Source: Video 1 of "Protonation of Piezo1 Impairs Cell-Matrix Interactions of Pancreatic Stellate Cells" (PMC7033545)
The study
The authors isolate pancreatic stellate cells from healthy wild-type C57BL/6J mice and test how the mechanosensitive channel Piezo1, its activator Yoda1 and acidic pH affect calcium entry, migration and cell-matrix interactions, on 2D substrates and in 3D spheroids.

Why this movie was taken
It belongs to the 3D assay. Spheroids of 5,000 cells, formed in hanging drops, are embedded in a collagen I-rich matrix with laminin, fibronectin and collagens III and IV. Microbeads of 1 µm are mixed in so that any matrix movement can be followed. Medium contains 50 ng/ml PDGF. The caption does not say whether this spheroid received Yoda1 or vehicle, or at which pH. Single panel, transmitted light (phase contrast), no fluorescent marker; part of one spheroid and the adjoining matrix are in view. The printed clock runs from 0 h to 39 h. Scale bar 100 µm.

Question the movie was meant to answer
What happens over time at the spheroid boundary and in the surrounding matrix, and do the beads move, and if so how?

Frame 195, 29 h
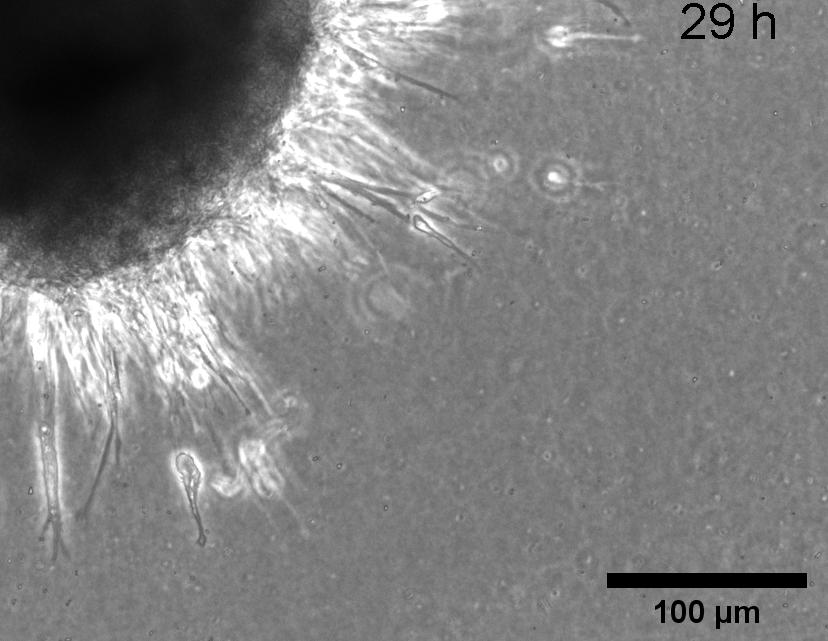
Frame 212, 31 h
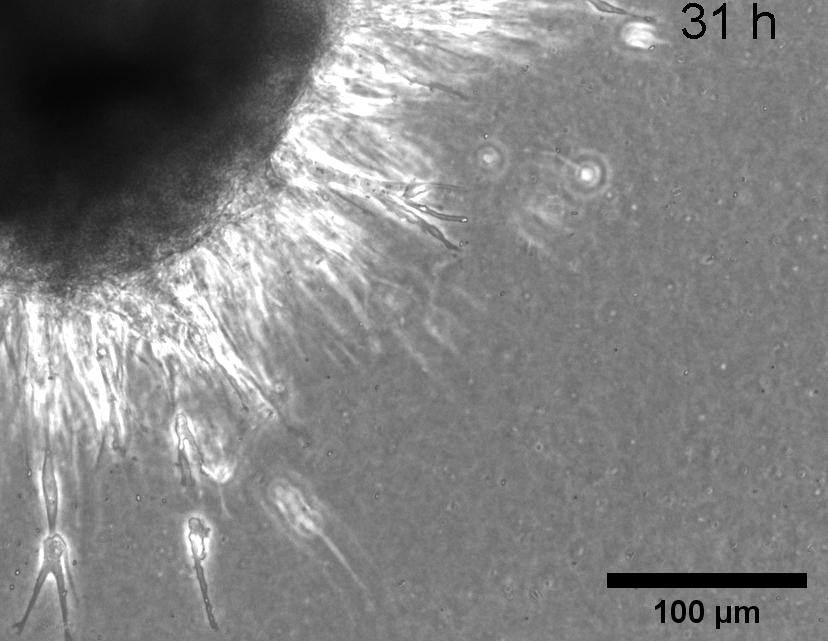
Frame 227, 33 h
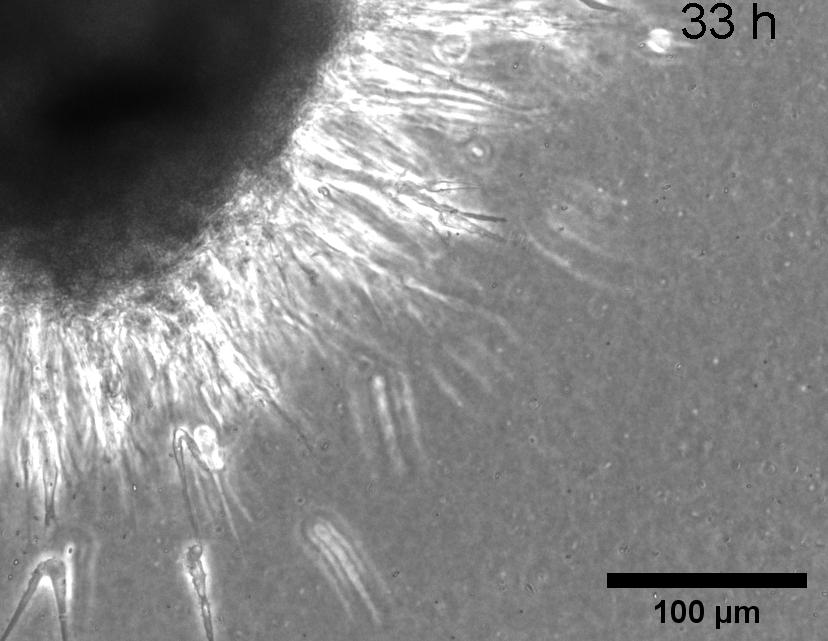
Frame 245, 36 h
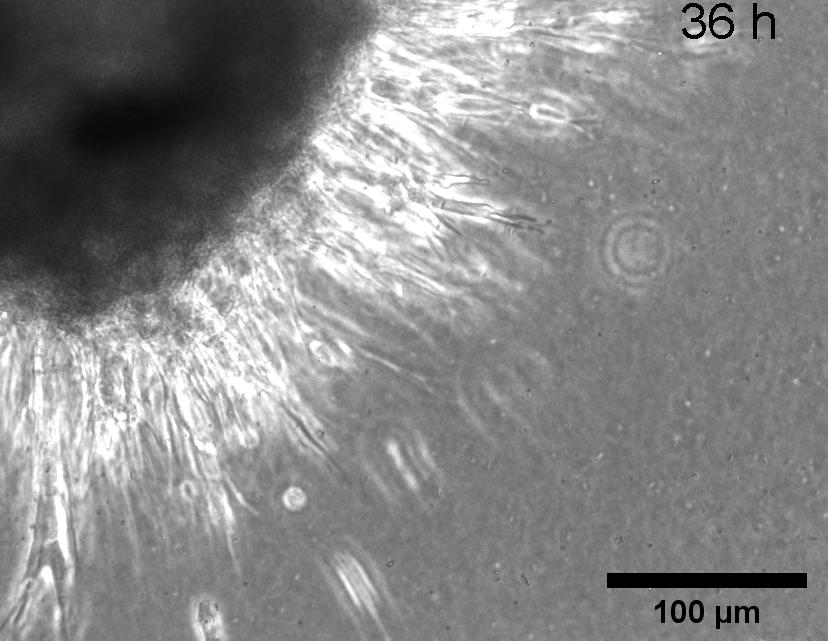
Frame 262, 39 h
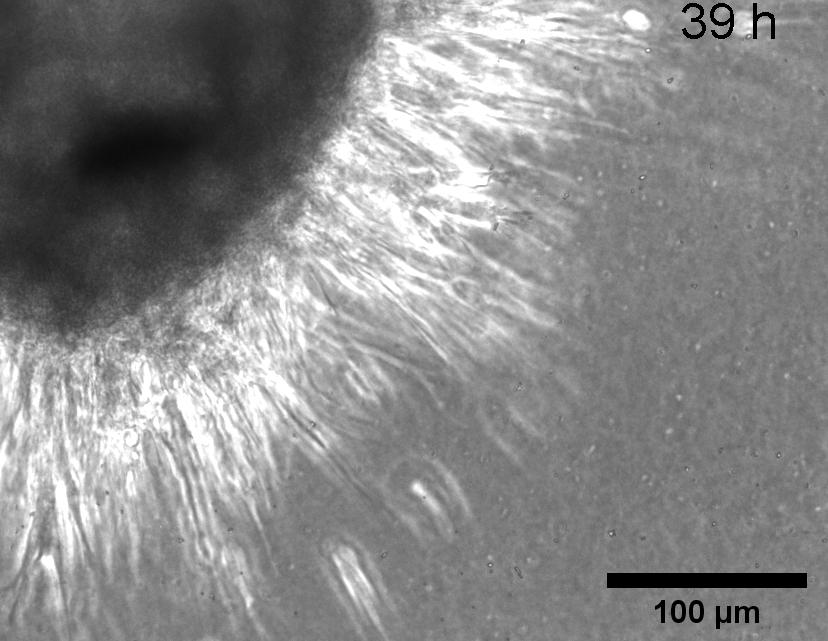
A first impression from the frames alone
The spheroid margin and a dark core patch move outward while the gel moves inward. From about 31 h the opaque core transmits more light, leaving an elongated dark patch. By eye the patch shifts roughly 25 µm between 33 and 39 h in the same direction as the local margin, while beads move the opposite way. Cells merely feeding the crown would not displace an internal landmark. Inference: the aggregate may be translating under uneven traction from its crown, or flattening and spreading around a dense, possibly dying centre. Whole-aggregate locomotion through a gel that it is itself contracting would be unusual.

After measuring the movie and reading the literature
Cell ball opens outward while pulling gel inward
In the visible quarter of one stellate-cell ball, the rim fans outward late in the movie rather than shifting one way, the middle becomes lighter, and the surrounding gel is still pulled inward.

What cannot be tested comes first: the opposite margin is out of view, there is one focal plane, one movie and no death marker. So a net shift of the spheroid, its depth and the state of its core stay open.

The observation itself is real. Late in the movie the opaque spheroid transmits more light and an elongated dark patch stands out. It moves about 27 um between 33.6 and 39 h, close to the reader's estimate. The margin goes from 140 um at 29 h to 169 um at 39 h. All 46 beads that could be followed in the last six hours move inward, only 6 of them close to the crown. Stage drift is too small to explain this. A dark wedge is already in about the same place at 0 h, so the patch seems unmasked rather than newly formed.

A travelling aggregate is not the best reading. If the tissue moved as one body, the rim should move in one direction. Instead, 29 of 29 rim landmarks move outward along their own radius (slope 1.09, rank correlation 0.97, almost no sideways motion). A synthetic translation gave slope zero, and most of an added sideways shift was recovered. This is spreading, the reader's second alternative.

Several measurements go the other way. Only 36 landmarks survived, against 245 in the synthetic test, and neighbours overlap. The 7 inner ones do not fan out; they move together with the patch. Core flow fitted translation somewhat better, and margin shape does not decide. I therefore put mainly-spreading at 70% and spreading plus a sizeable net shift at 20%.

The patch moved about twice as far as the rim, which uniform flattening would not give. Optical density drops centrally and its peak moves outward. Inference: the middle clears and tissue is displaced toward the crown. Cells leaving, thinning and a cavity were not distinguished, and the numerical match to an area-conserving outflow depends on the assumed centre. Still, the reader's claim that feeding the crown would not displace an internal landmark is not safe.

Outward cells with inward gel is expected when cells pull fibres toward themselves. The paper reports bead traction and 24 h invasion; late core clearing was not found there. Opposed motion is published for glioblastoma spheroids (PMC11069407), and spreading with inward beads for fibroblast spheroids (PMC13639091). What is left is a new case of a known behaviour, with a one-patch hint of emptying from the centre.

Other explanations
1. Net translation: rigid alone 5%; a sizeable shift added to spreading 20%. FOR: the 7 inner landmarks and patch move in nearly one direction; core flow grid prefers translation; margin profile fits translation (rms 2.5-3.2) almost as well as growth (2.2-2.9) over frames 214-260, and slightly better over frames 101-201. AGAINST: 29 of 29 rim landmarks fan out with near-zero tangential motion.
2. Uniform flattening (a version of spreading; under 10%). FOR: margin widens, centre lightens. AGAINST: uniform stretch needs the patch to move less than the rim; it moved about 31 vs 16 um radially (n=1 patch). Flattening concentrated at the centre is not excluded.
3. Apparent patch motion from the centre brightening (about 15%, for the patch only). FOR: the light zone follows the patch in the kymograph. AGAINST: the patch keeps its size and tracks at NCC >=0.95.
4. Focus, depth or illumination artefact for the outward motion (5%). FOR: single plane, out-of-focus cells, non-quantitative contrast. AGAINST: steady background, gradual motion, gel moving oppositely. No focus series, so not directly tested.
5. Dying dense centre: cannot tell. The wedge is off-centre and present at 0 h, which speaks against a late necrotic core; no death marker.

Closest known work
Nearest: PMC11069407 (opened): glioblastoma spheroids in collagen; with YU252 they expand while gel moves inward, called a seeming incompatibility. Same: opposed motion. Differs: before invasion, drug-induced, no core clearing in passages read.
PMC13639091 (opened): fibroblast spheroids in collagen spread over 48 h; beads move inward. Same: nearly the same assay. Differs: bead analysis over the first 8 h before invasion; no internal landmark in passages read.
PMC4791242 (opened): HT1080 spheroids; contracted gel, radial persistent motion at the periphery, slow and unpolarised at the core.
PMC11820107 (opened): spheroids on a dish lose height while widening; dark-core area nearly constant.
PMC12442610 (opened): radial outward nuclei flow in spreading spheroids and centre-of-mass displacement on some surfaces; 2D.
PMC7192581 (opened): inward gel deformation as contractility. PMC11942067 (opened): Yoda1 lowers spheroid spreading on surfaces. PMC13738475 (opened, a check, short record; abstract): radially symmetric inward forces.
Left as new: only the late central lightening with an inner feature moving farther than the rim, in one stellate-cell spheroid.

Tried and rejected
Circle fits: late centre uncertain by 10-30 um or failed, cannot separate growth from translation. Margin displacement versus angle: ambiguous. Short-step flow grid: noisy, favours translation in the dense core in both late bins though its synthetic controls worked; kept as counter-evidence. First forward-backward set (n=9) only weakly favoured radial motion, AIC 53.7 vs 56.7, dilation interval spanning zero. Early backward landmarks: correlations down to 0.5, without a return check. Window flow in the late near gel: low NCC and crown contamination, so individual beads were used. Searches for moving aggregates and core evacuation or cavity gave no direct match in titles and abstracts.

